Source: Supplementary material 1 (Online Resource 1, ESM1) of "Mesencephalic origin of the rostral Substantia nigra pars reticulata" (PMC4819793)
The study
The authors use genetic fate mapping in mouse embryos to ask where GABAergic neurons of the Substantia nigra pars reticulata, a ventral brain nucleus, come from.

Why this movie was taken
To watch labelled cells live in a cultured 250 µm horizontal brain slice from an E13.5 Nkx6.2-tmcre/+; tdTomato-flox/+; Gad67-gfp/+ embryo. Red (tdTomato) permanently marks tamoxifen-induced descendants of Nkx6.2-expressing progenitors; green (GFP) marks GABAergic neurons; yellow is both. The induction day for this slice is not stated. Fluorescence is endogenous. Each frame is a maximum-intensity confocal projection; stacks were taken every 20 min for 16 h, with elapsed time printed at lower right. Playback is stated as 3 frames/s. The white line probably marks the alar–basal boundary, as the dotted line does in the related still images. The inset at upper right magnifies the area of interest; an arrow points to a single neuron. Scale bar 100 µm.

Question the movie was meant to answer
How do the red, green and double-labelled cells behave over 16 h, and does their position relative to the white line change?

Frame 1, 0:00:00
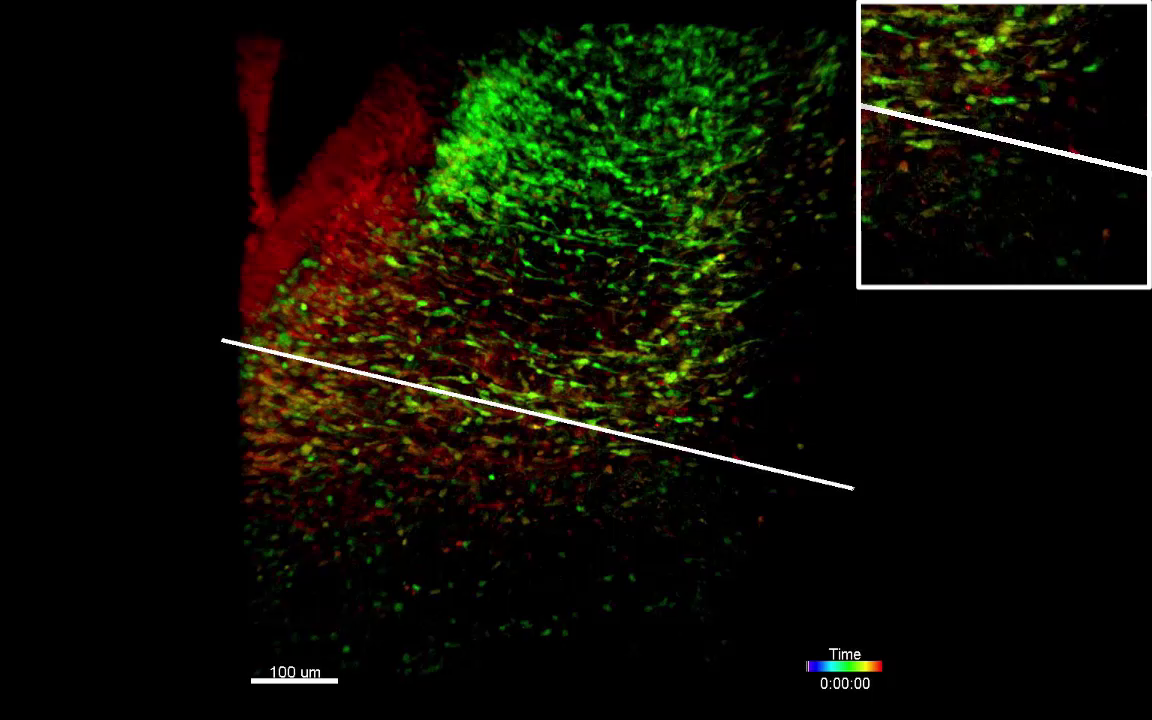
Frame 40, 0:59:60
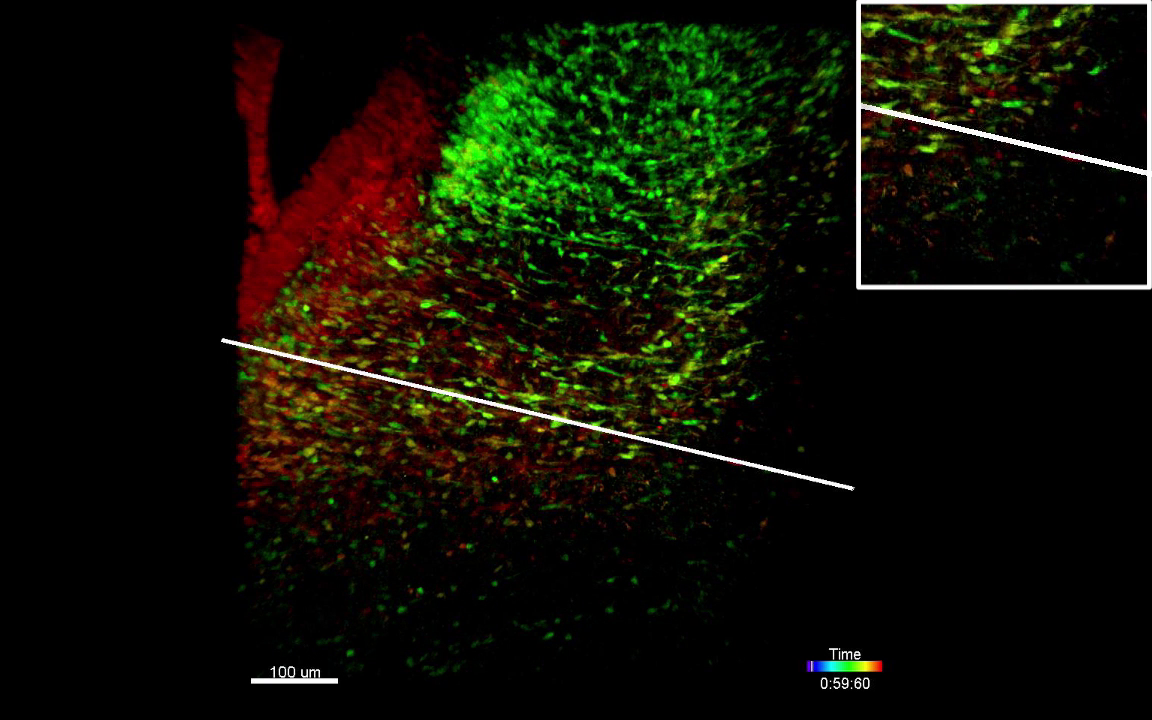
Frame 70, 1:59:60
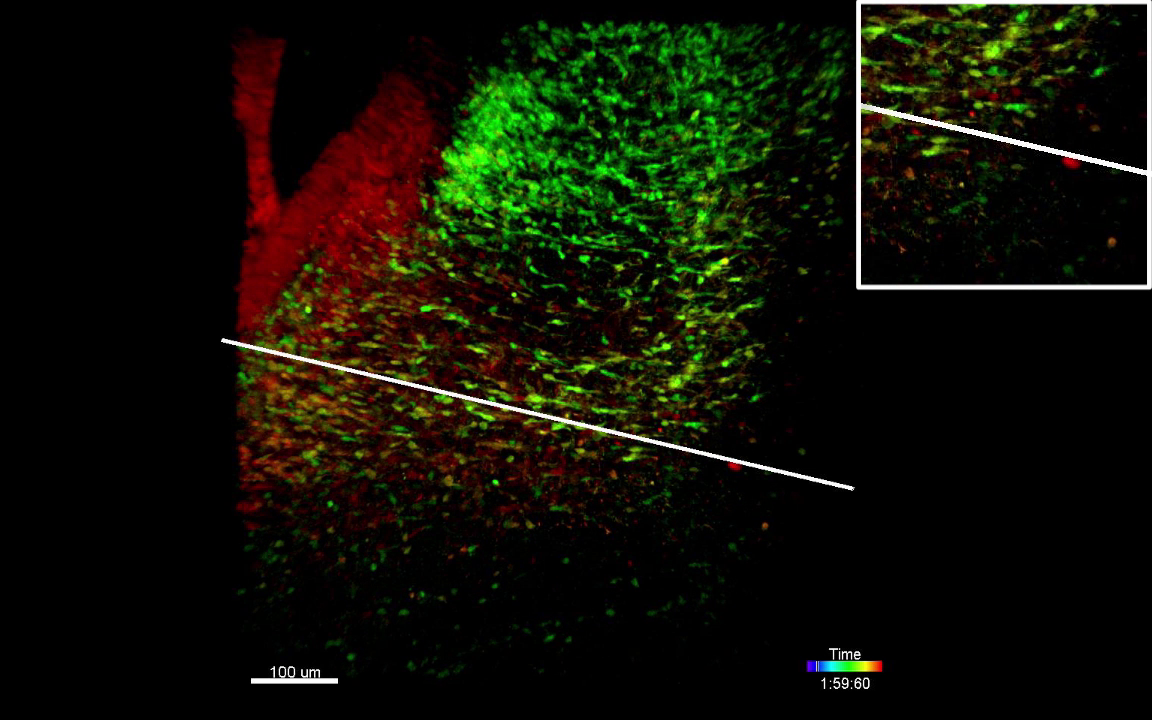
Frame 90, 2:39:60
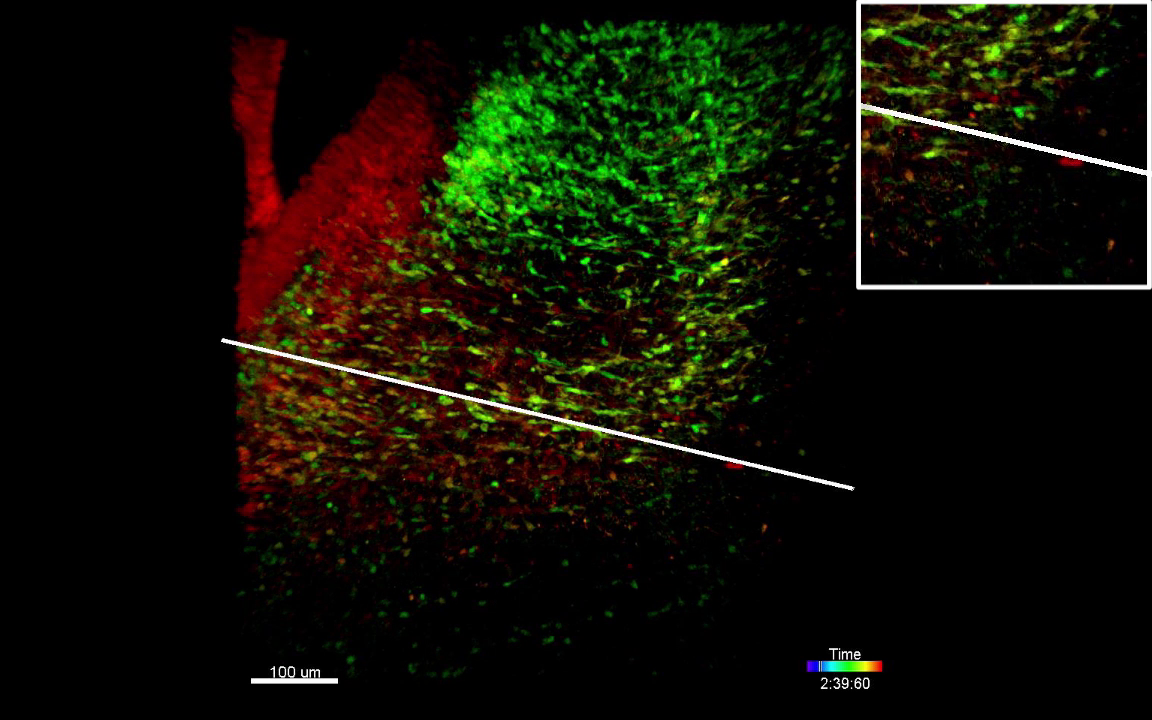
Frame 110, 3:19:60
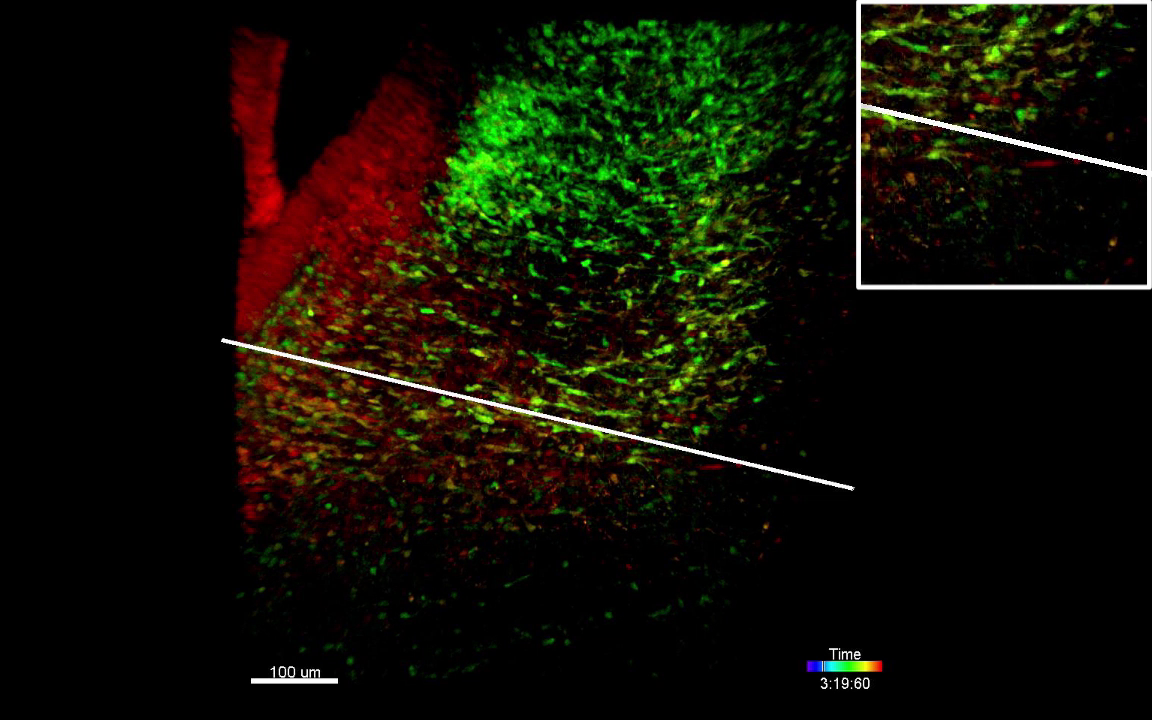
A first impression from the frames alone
Mantle neurons change from aligned spindles to many-directional, branched shapes, and crossing of the line accompanies this change. Seen: at the start most double-labelled mantle cells are short spindles nearly parallel to the line. From about 6 h more profiles are angular or point away from the line. By 12-16 h the outer mantle and inset hold compact bodies with branched processes and a mesh of thin fibres. The followed crossings of the line (about 10-11 h) come after alignment has started to break down. Inference: cells may migrate outward along a shared axis, then lose that polarity and explore, so that some turn across the boundary. Entry would then be a change of migratory mode, not the end of one directed stream. The alternatives are axon or dendrite growth by settling cells, and culture-induced loss of guidance. I am confident that shapes diversify, but not that this enables crossing.

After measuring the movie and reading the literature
Neurons lose alignment; link to crossing unproven
In this one cultured embryonic mouse brain slice, labelled neurons gradually lose a shared alignment over 16 hours, but much of their apparent passage over the drawn line is the slice sliding under it, and the three cells followed by eye moved as elongated or obliquely pointing cells, so nothing shows that losing alignment lets cells cross.

At the start of this E13.5 slice culture, labelled neurons along the drawn boundary are mostly spindles near-parallel to it; by the end, angular bodies and fine processes point many ways. The first reader saw this correctly. With the line masked and tissue motion removed, alignment falls from 0.32 to 0.22 between the first and last 5 h, in 26 of 34 tiles. Below the line, elongated bodies within 30 degrees of it drop from 0.82 to 0.46; above it they hardly change (0.84 to 0.79). Blur, noise and dimming do not explain the fall. It is gradual from about 4-6 h. Dorsal green-only tissue also loses some coherence, so a general maturation or culture effect is likely part of it.

The claim that crossing accompanies or follows this change could not be tested properly: two automated tracking attempts failed to give a usable crossing census, and neither showed a net ventral movement (1 down and 2 up; 11 down and 11 up).

What can be said is this. The line is fixed while the slice slides under it, a median 24 um over 16 h. At x 430-560, double-labelled signal beyond the line rises from 29% to 51% in the picture but only 28% to 35% relative to tissue. Much apparent mid-mantle crossing is therefore drift, although a real outer gain remains.

Three cells were followed by eye. Two cross the drawn line; the third was already past it. Relative to tissue, only the authors' arrowed cell ends clearly across (+13 um); the other two end 6-7 um past, close to registration error. Cell A moves about 27 um in one 20-min step with its body still only 18-31 degrees off the line; cell D lies 37-76 degrees off it; the arrowed cell is steep in one stack. A process points over the line first in A and D by eye. None securely branches after entry: D stays elongated, and the arrowed cell's lobed shape may be two touching cells. Aligned cells are already beyond the line at 0 h. This is mixed evidence: turning before crossing is possible, and loss of polarity as its enabling cause is neither shown nor excluded.

The source paper shows this movie and stills (Fig. 3e-g) as evidence of migration, and reports no shape, orientation, track or drift measurement in the passages read. Fast steps by bipolar cells and multipolar phases are already described in neighbouring dopaminergic neurons at the same age. I score it as a modest new case of a known kind; the firmest product is a caution about reading positions against an unregistered line.

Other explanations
1. Reader's version: loss of shared polarity enables crossing (about 0.2). For: alignment falls before the followed passages; C and D are turned off-axis, and processes of A and D point over the line first. Against: A's body passes at 18-31 deg; aligned cells are already across at 0 h; no population link shown.
2. Process outgrowth by settling cells alone explains the shape change (about 0.3 as sole cause; compatible with the main explanation). For: fine mesh late; above-mantle bodies stay aligned, 0.84->0.79, while gradient alignment falls. Against: below-line bodies do turn. Axon vs dendrite unknown.
3. Culture-induced loss of guidance or slice flattening (about 0.3, contributing). For: tissue deforms, ventricle opens, outer signal rises several fold, dorsal coherence also falls. Against: dorsal alignment barely falls (0.18->0.16).
4. Drift under a fixed line. Shown to account for about two thirds of the apparent mid-mantle rise; does not explain A's 27 um tissue-frame step in 20 min, if identity holds.
5. Depth change or mistaken identity in a projection (about 0.25 for any one cell). C between 10.3 and 11.0 h rests on the authors' arrow.
6. Brightness/blur artefact of the alignment fall (<0.05).

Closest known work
Nearest, opened (passages): PMC6349407. E13.5 horizontal slices, neighbouring nigral dopaminergic neurons: slow movement is default, infrequent fast spurts go with bipolar shape, cells switch between bipolar and multipolar, and a body moves along its leading process. Same: stage, slice plane, occasional fast steps by elongated cells, shape diversity. Left as new here: only the cell type (Nkx6.2-lineage/GABAergic) and the tissue-scale fall of alignment, in one slice.
PMC11412908 (opened, passages): cortical interneurons leave tangential streams through polarity change; the reader's idea in another region, with manipulation.
PMC7642122 (opened, passages): leading-process branching and nucleokinesis in cortical interneurons.
PMC11576407 (opened, passages): ventral midbrain GABAergic subtypes, netrin-1-dependent migration; no match for time-lapse, live imaging, bipolar, multipolar or leading process.
PMC9485944 (opened, passages): review; SNR GABAergic precursors arrive mostly E14.5-E16.5, netrin-1/DSCAM guidance; returned passages do not describe migrating-cell shape.
PMC5434118, PMC1950908: search results only, not opened.

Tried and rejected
Claim withdrawn: 'three cells cross polarised and branch afterwards' (my first draft). Remeasurement left 1 of 3 clear tissue-frame crossings and 0 of 3 secure cases of branching after entry; the D seed at 9.33 h picked a different spot and is ignored, and A's body before its step is partly hidden by the line.
Hessian thin-ridge orientation: about half its ridges were steep to the line at 0 h when cells look aligned; fails its own visible case.
Nearest-neighbour tracking: limited to steps under about 12.5 um; 1 down, 2 up. The single downward track matches cell D's place and time.
Large-step up/down test: 119 down, 142 up, no ventral bias, but it missed cell A's step and includes mislinks; inconclusive. Its outward excess (163 vs 120, p about 0.01; dorsal control 552 vs 491, p=0.06) is a lead only.
Registration is a smooth quadratic fit (median residual 1.6-4.5 px) on labelled tissue including migrants, so it could absorb common migration; dorsal and ventral patches off the stream move down similarly. A first registration script failed and was rerun.

